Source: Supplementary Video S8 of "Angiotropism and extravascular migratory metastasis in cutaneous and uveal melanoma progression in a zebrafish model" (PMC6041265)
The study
The authors examine how human cutaneous and uveal melanoma cells move and interact with blood vessels, in co-culture with human endothelial cells and after injection into living zebrafish embryos.

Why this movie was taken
It is the live-imaging record for the uveal melanoma xenografts. Human OMM 2.3 cells carrying GFP (green; line established from a liver metastasis) were injected into the yolk sac of embryos 2 days after fertilization, then kept at 34 °C. The host line, Tg(kdrl:Hsa.HRAS-mCherry), expresses mCherry in endothelial cells, so blood vessels are red; the field includes intersegmental vessels. The embryo was anaesthetised, mounted in agarose and imaged from 30 hours post injection on a Zeiss LSM 880 confocal (40x water objective). Z-volumes were acquired at 1-2 µm; whether the frames are projections is not stated. One panel, one acquisition every 20 min for 8 h. No clock or scale bar is printed in the frames.

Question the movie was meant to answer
Where are the tumour cells relative to the vessels, and do their position and shape, or the vessels, change over time?

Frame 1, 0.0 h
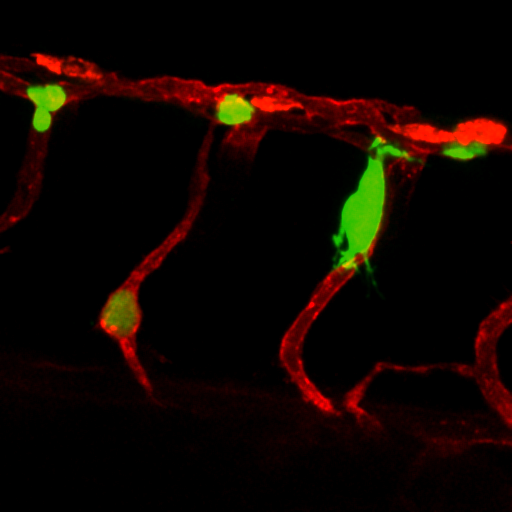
The system is a set of human uveal melanoma cells inside the trunk of a living zebrafish a little over three days old. Intersegmental vessels, outlined by endothelial mCherry, run between the muscle segments and join the dorsal longitudinal anastomotic vessel along the back; normally they carry blood to and from the main axial vessels. The tumour cells were injected into the yolk sac, so those here have probably travelled in the blood and lodged in vessels narrower than themselves, although melanoma cells can also spread along the outer surface of vessels (PMC9594150). The movie tests whether they stay put, crawl along the endothelium or leave, and whether the vessels remodel.

At 30 h post injection, all the GFP cells are associated with vessels, but in different states. One is round and sits within an intersegmental vessel, whose wall bulges around it, as expected of a cell wedged in the lumen. Compact cells sit where intersegmental vessels meet the dorsal vessel, and another lies flattened beneath it. A much larger, elongated cell, or several tightly packed, lies along one intersegmental vessel, sending fine protrusions beyond the endothelial outline. That suggests it is at least partly outside the vessel, though a possible projection cannot settle this. The intense mCherry-channel patches on the dorsal vessel are filled bodies that also give some GFP-channel signal, unlike the vessel walls, so autofluorescent pigment cells are more likely than strongly expressing endothelium, though saturation leaves this open.

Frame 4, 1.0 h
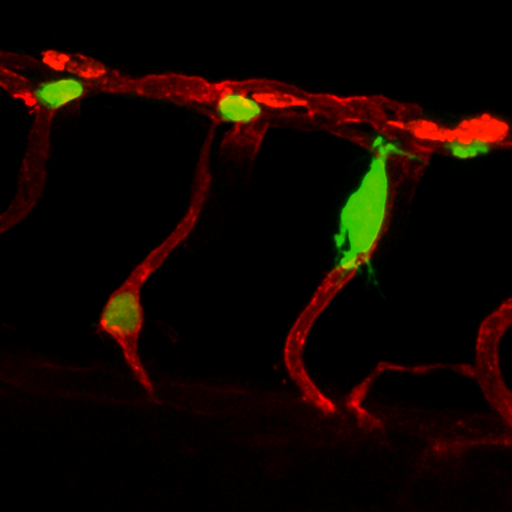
The tumour cell at one junction with the dorsal vessel pulls itself out of the intersegmental vessel within about 20 minutes. The lobe that reached down the lumen is gone, the cell rounds into a plug, then lengthens into an oval along the dorsal vessel. Actomyosin contraction of its cortex probably drew the lobe in, though blood flow could have pushed it, or the lobe was a second cell that merged into the outline or washed away. The neighbouring junction cell stays put but raises a small dorsal knob at 0.3 h and takes it back by 1.0 h.

A small, irregular, intensely mCherry-bright body appears low on the same intersegmental vessel, its arms reaching past the vessel outline, stretches out, and by 1.0 h a similar body lies beside the tumour cell. If it is one cell, its changing shape and travel suggest a host leucocyte, perhaps a macrophage carrying fluorescent debris, but no marker confirms this.

The wedged cell and the large elongated cell hold their positions; the latter's fine protrusions persist without advancing it. The vessels keep their layout.

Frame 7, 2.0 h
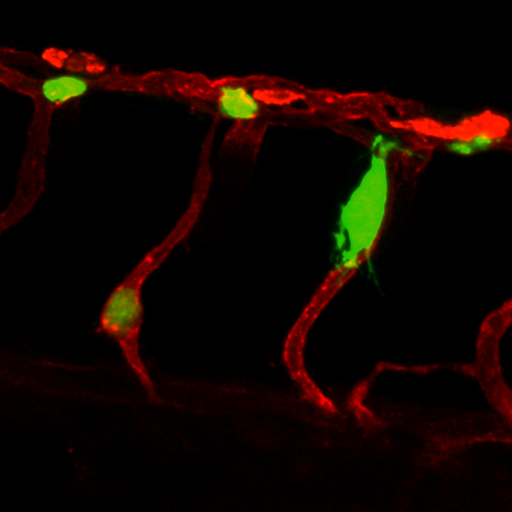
The tumour cell at the junction is probing the intersegmental vessel rather than leaving it for good. It extends a blunt lobe back into the lumen within about 20 minutes. The lobe is rounded and partly necked off by 1.7 h, then gone by 2.0 h, leaving a compact oval at the same junction. This repeat favours one cell cycling between protrusion and retraction over the earlier alternatives of a second cell or a one-time push by flow, though a detached lobe lost between frames remains possible. The smooth, broad shape suggests a pressure-driven, bleb-like protrusion pulled back by cortical contraction, but no actin or myosin marker tests this.

The neighbouring junction cell becomes angular and knobbly without moving away. The mCherry-bright body beside the first cell is gone by 1.3 h, consistent with a mobile host cell or drifting debris. The wedged and large elongated cells stay put, the latter keeping its fine protrusions, and the vessel layout is unchanged: here shape changes faster than position.

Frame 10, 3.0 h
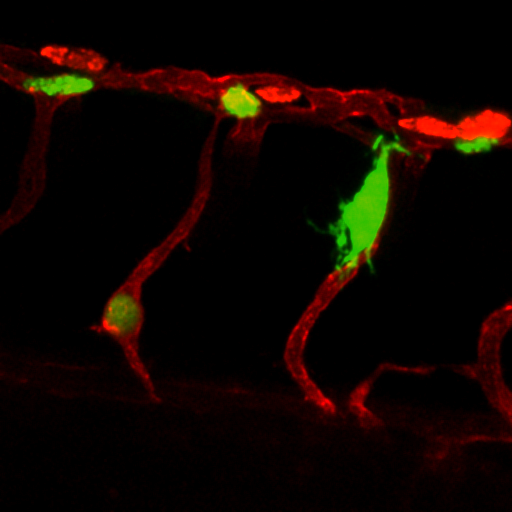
The large tumour cell is exploring the tissue around its vessel without moving its body. A fine process on the side facing away from the endothelium, barely detectable at 2.3 h, lengthens and branches by 3.0 h, while the process at its ventral end shortens. Extension in one place and withdrawal in another suggests local actin assembly and loss, probably without enough adhesion or pulling force to move the cell. The new process reaching well clear of the mCherry outline strengthens the case that this cell is at least partly extravascular.

The junction cell that earlier sent lobes into the intersegmental vessel now spreads along the dorsal vessel until it is about half as long again. This gradual flattening suggests adhesion to the wall or moulding by the lumen, rather than another blebbing cycle. Its neighbour does bleb: a prominent dorsal knob at 2.3 h becomes two by 2.7 h and is largely absorbed by 3.0 h. The wedged cell stays lodged.

A beaded, mCherry-bright streak lies inside the intersegmental vessel outline just below the spread cell at 2.7 h only, perhaps another passing host cell or debris. A thin endothelial link between two neighbouring vessels loses signal at its midpoint from 2.7 h while both ends remain, which could be thinning, early pruning or a local shift in focus.

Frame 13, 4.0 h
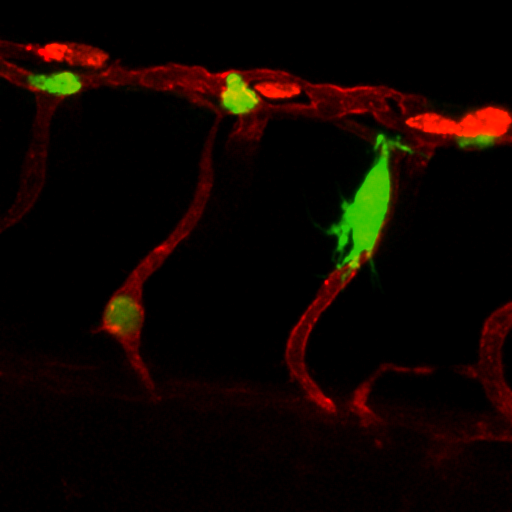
The tumour cell spread along the dorsal vessel reverses course. Its forward tip becomes dim and beaded at 3.3-3.7 h, and by 4.0 h the cell is a shorter oval, still at its junction. It shortens without widening and loses about a sixth of its projected area, so it is not simply rounding up; it may be contracting into depth, shedding material or starting to shrink. Its neighbour again pushes out a smooth dorsal knob, small at 3.3 h, less distinct at 3.7 h and prominent by 4.0 h, a repeat that fits bleb-like cycling.

The large cell still anchors its body and remodels only its edge: the process facing away from the vessel draws out into a hair-thin arc that is still present, with a fainter tip, at 4.0 h, while the ventral process becomes longer and thinner. Such reach without advance suggests probing, not traction. The wedged cell stays lodged.

The endothelium withdraws a short spur from one intersegmental vessel. The thin link between neighbouring vessels is now interrupted, its midpoint falling almost to background from 3.3 to 4.0 h while both ends persist. A loss held over several frames favours real thinning or pruning over flicker, though a local focus shift remains possible.

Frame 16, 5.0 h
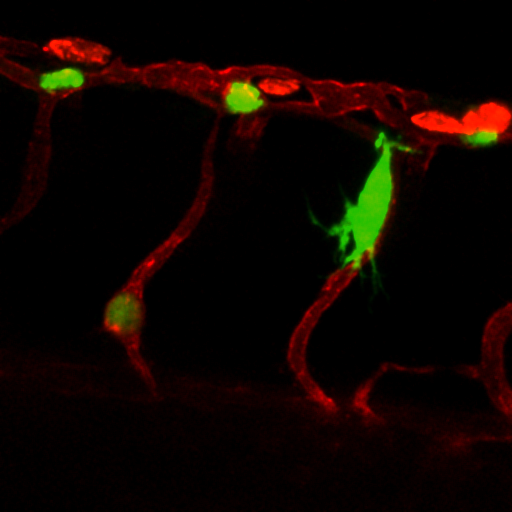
The tumour cell at the middle junction takes back its dorsal knob: it is shorter by 4.3 h and absorbed into a rounded, lumpy outline by 5.0 h. Regrowth and loss within about an hour fit a bleb refilled by cortical contraction, though no actin marker tests this. Its neighbour goes on shrinking: it holds its length through 4.3 h, shortens by 4.7 h and barely recovers by 5.0 h, while its projected area declines to about three quarters of its 3.0 h value. The middle cell keeps its area, so this looks like a change in one cell rather than fading of the whole field. Neither cell leaves its junction.

The large cell sends several hair-thin processes past its ventral end, longest at 5.0 h, and its curved process away from the vessel persists and thickens. These slender protrusions, probably actin-based and filopodia-like, contrast with the junction cells' blunt lobes, perhaps reflecting different surroundings. Its body still does not advance.

The wedged cell stays lodged. The endothelium beside it withdraws a short spur by 5.0 h, and a faint sprout higher on that vessel appears and disappears, consistent with filopodial activity. The thin intervessel link stays interrupted.

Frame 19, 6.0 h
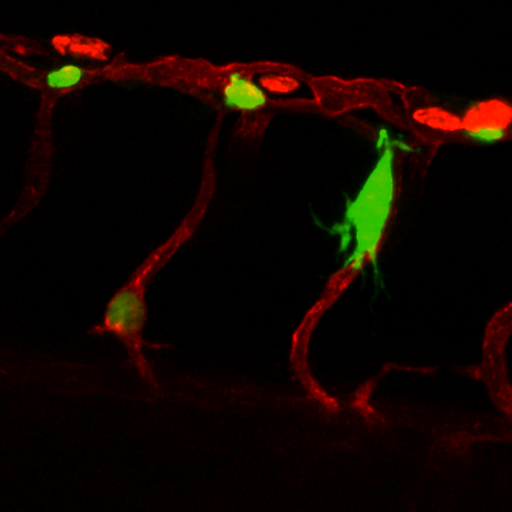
The endothelium around the wedged tumour cell becomes locally active, regrowing a spur where one had withdrawn by 5.0 h. At 5.7 h short processes emerge on both sides of the vessel at and just below the cell's ventral edge, and by 6.0 h the one just below the cell is longer, thin and straight. Its growth over two frames favours filopodia-like extension over flicker. In zebrafish, endothelium remodels around arrested tumour cells under the control of flow and VEGF receptors (PMC8222393); wall stretch, reduced flow past the plug or tumour-derived VEGF could each act here, but nothing separates these, and earlier spurs retracted. The wedged cell itself stays round and lodged.

The middle junction cell stays rounded through 5.7 h, then turns angular and pushes out a small dorsal knob again by 6.0 h, repeating its bleb-like behaviour. Its neighbour becomes a compact, smooth-edged oval by 5.7 h, and by 6.0 h its projected area is little more than half its 3.0 h value, a sustained shrinkage that may signal stress.

The large cell keeps its body in place while its longest ventral process extends to about twice its 4.0 h reach, so its probing still yields no advance.

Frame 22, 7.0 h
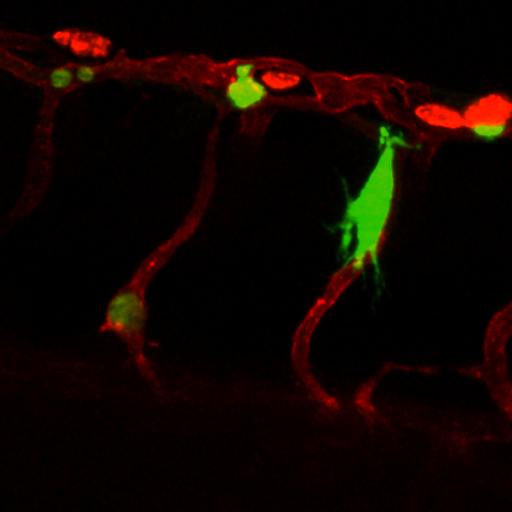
The tumour cell that earlier sent lobes into its intersegmental vessel breaks up and probably dies. Still one small, smooth oval at 6.3 h, after about three hours of shrinking, it is two separate, smooth, unequal spheres by 6.7 h, and by 7.0 h both have lost most of their GFP signal. Division could give two bodies, but the prior shrinkage and simultaneous dimming fit fragmentation followed by leakage of GFP. Other tumour cells keep their brightness over the same frames, including the dimmer wedged cell, arguing against general bleaching; a local focus shift is less likely because both outlines remain sharp. No death marker confirms this, and its earlier blebbing may have reflected stress rather than probing.

The middle junction cell reabsorbs its dorsal knob by 6.3 h, raises a slender one at 6.7 h and shows a rounded bleb on a narrow neck at a slightly different spot by 7.0 h. The flattened cell beneath the dorsal vessel, mottled for the first hours, is now compact and smooth.

The endothelium beside the wedged cell withdraws its spurs to stubs, so the activity at 6.0 h was not sustained sprouting. The large cell shortens its outward curved process and extends another nearby, without advancing.

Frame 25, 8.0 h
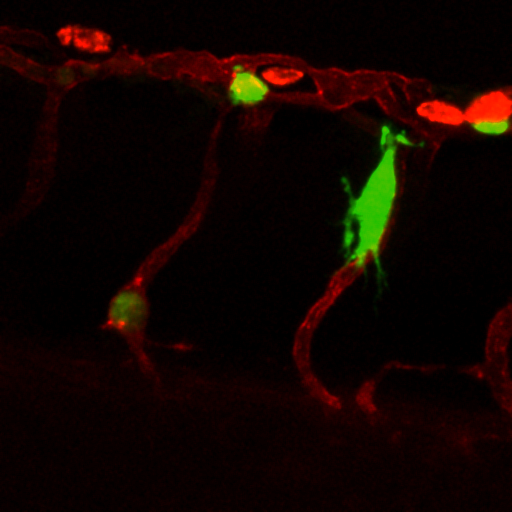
The dead tumour cell's remnants keep losing GFP until, by 8.0 h, only faint ghosts remain at the junction. Both spheres fade in place over successive frames while their neighbours stay bright, which supports death over division. They appear bordered by endothelium on both sides, as if inside the vessel, and their staying put suggests little flow there. The gradual decline fits slow leakage, or quenching and digestion inside an unlabelled host phagocyte, rather than one abrupt rupture.

The endothelium just below the wedged cell sends its spur out again: a stub at 7.0 h, it has a bright, thickened tip by 7.7 h that lies still farther from the vessel at 8.0 h. The 7.0 h withdrawal was therefore a pause in repeated probing. No lumen is visible, so whether this becomes a true sprout is unknown.

The middle junction cell reabsorbs most of its bleb by 7.3 h and shows only a small dorsal nub at 8.0 h. The large cell's curved process is nearly gone by 7.3 h, while its newer outward one becomes beaded and knob-tipped; the body has not advanced. Over eight hours the surviving tumour cells change shape far more than position along their vessels. The main vessels persist, but the thin intervessel link stays interrupted, and the dorsal vessel with its tumour cells moves almost a tenth farther from the mid-trunk, through host growth or slow tilting.

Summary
Human uveal melanoma cells in the zebrafish trunk remain at vessels for eight hours, changing shape far more than position. They probably arrived in the blood. One round cell stays wedged in an intersegmental vessel whose endothelium bulges around it. Cells at junctions with the dorsal vessel show two behaviours. One withdraws a lobe from an intersegmental vessel by 1.0 h, re-extends and loses it by 2.0 h, spreads along the dorsal vessel by 3.0 h, then loses nearly half its projected area by 6.3 h, splits into two spheres at 6.7 h and fades to ghosts by 8.0 h, probably dying. Its neighbour repeatedly forms and reabsorbs dorsal knobs (0.3, 2.3, 4.0, 6.0 and 7.0 h), resembling contraction-driven blebbing. The large elongated cell, or tight group, keeps its body against one vessel while extending fine, branched, probably actin-based processes into surrounding tissue, especially from 3.0 h, without advancing. The endothelium extends and withdraws spurs near the wedged cell, most clearly from 5.7 h. The main vessels persist, but a thin link between two intersegmental vessels is interrupted from about 3 h.

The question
The movie answers this partly. Every tumour cell in view is vessel-associated at 0.0 h, and the surviving cells keep their places along the vessels through 8.0 h, moving only with the dorsal tissue as it rises away from the mid-trunk. Shape changes are clear: junction-cell lobes and knobs and the large cell's changing processes (3.0-8.0 h). The main vessels persist, with small endothelial changes beside the wedged cell (6.0 and 8.0 h), a widening gap within the dorsal vessel network and the lasting break in the thin link. The authors' legend describes the cells as attached to the outer surface of vessels. That fits the large cell, which looks at least partly extravascular; the wedged cell and the dying cell's spheres look intraluminal. Without optical sections or a lumen tracer none of this is proven. No cell is seen crossing a vessel wall, and no tumour-free control is shown.

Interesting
1. A junction cell shrinks for about three hours, fragments at 6.7 h and fades. Its earlier blebbing may have signalled stress, or flow and host phagocytes may have damaged it. Death is likely; the cause is unknown. Annexin V or a caspase reporter, with labelled macrophages and neutrophils, would test this.

2. The endothelium just below the wedged cell sends out a spur that retracts by 7.0 h and is longer, with a thickened tip, by 7.7-8.0 h. Wall stretch, altered flow or tumour-derived VEGF could drive it; in zebrafish, blocking VEGF receptors reduces endothelial remodelling around arrested tumour cells (PMC8222393). The extension is clear, but its link to the tumour cell is a guess. Inert beads, VEGF receptor inhibition, flow imaging and tumour-free vessels would separate these.

3. Vessels change away from the tumour cells too. The dorsal vessel network widens a gap, small at 0.0 h and distinct from 4.0 h, around an intensely bright body, probably a pigment cell, that becomes more compact. The thin intervessel link loses its midpoint between 2.3 and 3.3 h and does not regain it by 8.0 h. Normal remodelling or pruning is plausible, but a focus shift and fading mCherry could contribute, so my confidence is low to moderate. Full z-stacks, a circulating dye, and endothelial-nuclear and pigment-cell markers would resolve both.

